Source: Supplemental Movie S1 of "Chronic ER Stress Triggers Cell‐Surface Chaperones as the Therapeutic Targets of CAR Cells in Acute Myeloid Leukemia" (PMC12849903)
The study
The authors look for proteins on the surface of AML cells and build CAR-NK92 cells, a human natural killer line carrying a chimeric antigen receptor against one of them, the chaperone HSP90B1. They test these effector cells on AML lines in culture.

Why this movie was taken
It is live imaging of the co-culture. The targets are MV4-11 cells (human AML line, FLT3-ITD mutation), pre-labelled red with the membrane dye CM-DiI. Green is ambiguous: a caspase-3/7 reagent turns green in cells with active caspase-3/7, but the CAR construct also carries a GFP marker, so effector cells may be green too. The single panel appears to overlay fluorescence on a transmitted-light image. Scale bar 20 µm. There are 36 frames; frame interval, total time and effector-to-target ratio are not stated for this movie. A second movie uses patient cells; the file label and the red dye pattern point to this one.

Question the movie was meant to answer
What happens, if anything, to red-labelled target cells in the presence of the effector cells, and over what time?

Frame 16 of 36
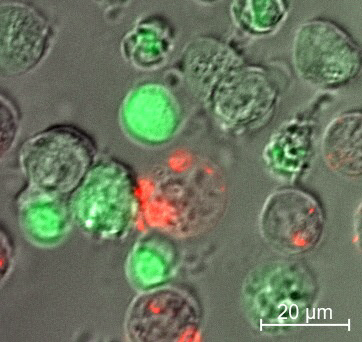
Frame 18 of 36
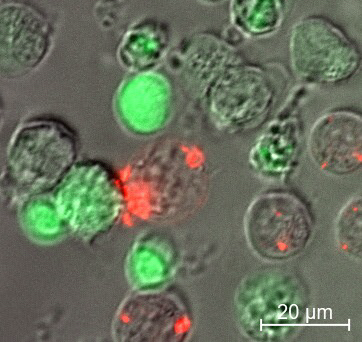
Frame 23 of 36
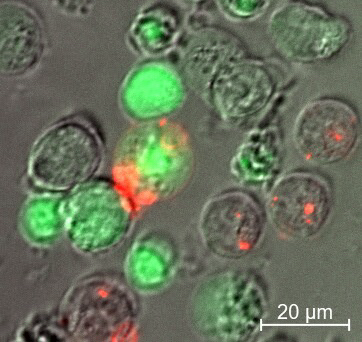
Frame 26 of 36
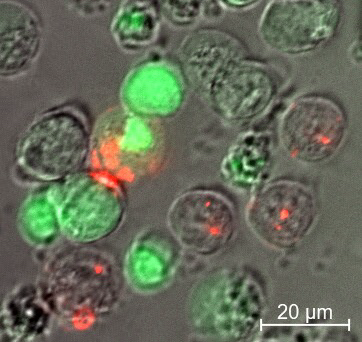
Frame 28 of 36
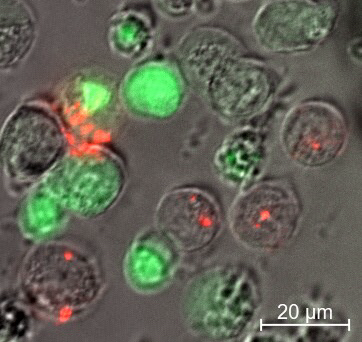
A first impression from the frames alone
The target becomes caspase-positive just as it reaches a second bright cell, so the death may follow a second contact. Frames: the target holds the granular effector for about 21 frames without caspase signal. It drifts until its free edge is almost touching the large bright cell (about frames 19-21). Signal appears in frame 22, is bright by 23, and the cells separate by frame 28. In several of these frames a small CM-DiI spot sits on the edge nearest the bright cell. My notes treated this cell only as a possible source of overlapping signal. Knowledge: sublethal hits from successive killer cells can add up to target death. Inference: if the bright cell is a GFP-high effector, it may have delivered the last hit or added to damage. Coincidence remains possible, and a bystander touching another bright cell stays negative.

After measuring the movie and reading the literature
Leukaemia cell dies soon after touching second cell
In one leukaemia cell (1 of 1 seen), held by an engineered killer cell for at least 20 minutes, a death-enzyme signal appeared about three minutes after it came up against a second bright green cell, but the first killer alone explains the death at least as well.

What could decide the cause - granule release at each contact, a caspase dye separate from GFP, depth - was not recorded. The claim rests on one event, 1 of 1 targets that turned green in Movie S1.

The timing is real. The labelled leukaemia cell drifts with its granular partner until its edge lies within 0.7 um of the bright green cell at frame 19 and stays there through frame 24. Green is absent through frame 21, appears in 22 and is strong in 23, while a stuck green cell stays constant. The rise is centred over the target, so spill-over is not the cause. The bright cell is displaced more than its neighbours, suggesting true contact.

The paper's figure supplies a clock: its 0, 2 and 4 minute panels match frames 20, 22 and 24 by eye. The first partner had therefore held the target for at least 21 minutes, and the bright cell was near for about three, when the signal appeared.

That weakens the second-hit reading. NK granule killing reportedly needs one conjugation of 10-20 minutes, and in NK92 killing caspase-3 trails granzyme B by about six minutes. The target stayed attached to the first effector to the end; the bright cell neither spread nor held on. In 3 of 3 bystanders, contact or near-contact with other green or granular cells was followed by no signal while filmed, though those cells may not be effectors. In Movie S2 a primary cell turned green after close approach to one dim cell.

One argument failed. I had expected the target's coarser texture to show damage before the second contact, but bystanders are as coarse. Its larger size and weaker rim are not specific. The close timing still counts for the second cell, and a primed target might respond quickly.

The reading is not excluded. Additive damage is established for T cells, and NK Fas-ligand killing builds over contacts under four minutes. The bright cell may be a GFP-high effector or a dying cell; saturation hides which.

The source paper already shows the event: Figure 5f keeps the bright cell in every panel and its cartoon draws two CAR cells. Its text proposes no second hit in the passages read, and says activation comes within minutes of interaction. The useful correction is that the figure's time zero omits about 19 minutes of engagement already on film.

Verdict: observation confirmed; cause undecided, leaning to the first killer alone.

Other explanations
(1) The bright cell gave the last or an added hit (about 15-20%). For: order of events, likely contact, no DiI, the paper's two-CAR-cell cartoon, known additive cytotoxicity; a target already primed could respond faster than a fresh one. Against: about 3 min is fast; no spreading, no stable synapse, no lasting DiI patch. (2) The bright cell is a dying, caspase-positive cell and not a working effector (a rival about identity, roughly even odds): smooth (texture 7.5-8.4 against 18-30 in the granular effector), about 12 um, 45-78% of its pixels saturated in green. GFP and caspase dye share the channel, so undecided. (3) The grey DiI-negative neighbour triggered death: unlikely, a gap is visible in frames 22-23 and it arrives about frames 24-28. (4) Bleed-over or gain change: rejected for onset. (5) Overlap in z without contact: possible, though the bright cell's displacement argues against it.

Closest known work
Nearest: PMC8410835 (passages opened), additive cytotoxicity: sequential or simultaneous CTL contacts deliver sublethal hits that add up. Same idea; differs in using CTLs with damage reporters, and it calls B-lymphoma killing binary. PMC5216932 (passages opened): granule killing by NK cells after a single 10-20 min conjugation; FasL killing accumulates over short contacts under 4 min, so it covers both readings; primary NK and NK92-MI on U-2 OS. PMC6092488 (passages opened): NK92-C1 on HeLa, caspase-3 about 6 min after granzyme B; warns that two NK cells on a target may change kinetics. PMC5562680 (passages opened): NK-92MI in microwells, attribution difficult when cells crowd. PMC1828617 and PMC7386628: abstracts only. What is left as new: only the combination CAR-NK92 on an AML cell, on one event, with cause untested.

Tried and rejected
Target granularity as a sign of damage before the second contact: rejected, bystanders have the same texture. Rim contrast: overlapping ranges (12-21 in the target in frames 1-8, 7.5 at frame 20, 14-35 in bystanders), weak only. First bright-cell segmentation had implausible shapes and was replaced. Spill-over, gain change and the grey neighbour as triggers: rejected for onset. Direction of green entry: uninformative; in frames 22-25 the third of the target facing the bright cell is in fact greener than the far third (18.4 against 14.1 at frame 22), which could be read either way since the signal is central and slightly off-centre. Bright-cell identity: undecidable through saturation. Outline areas of the target in frames 1-5 included a bystander, so only inscribed radius is used there.

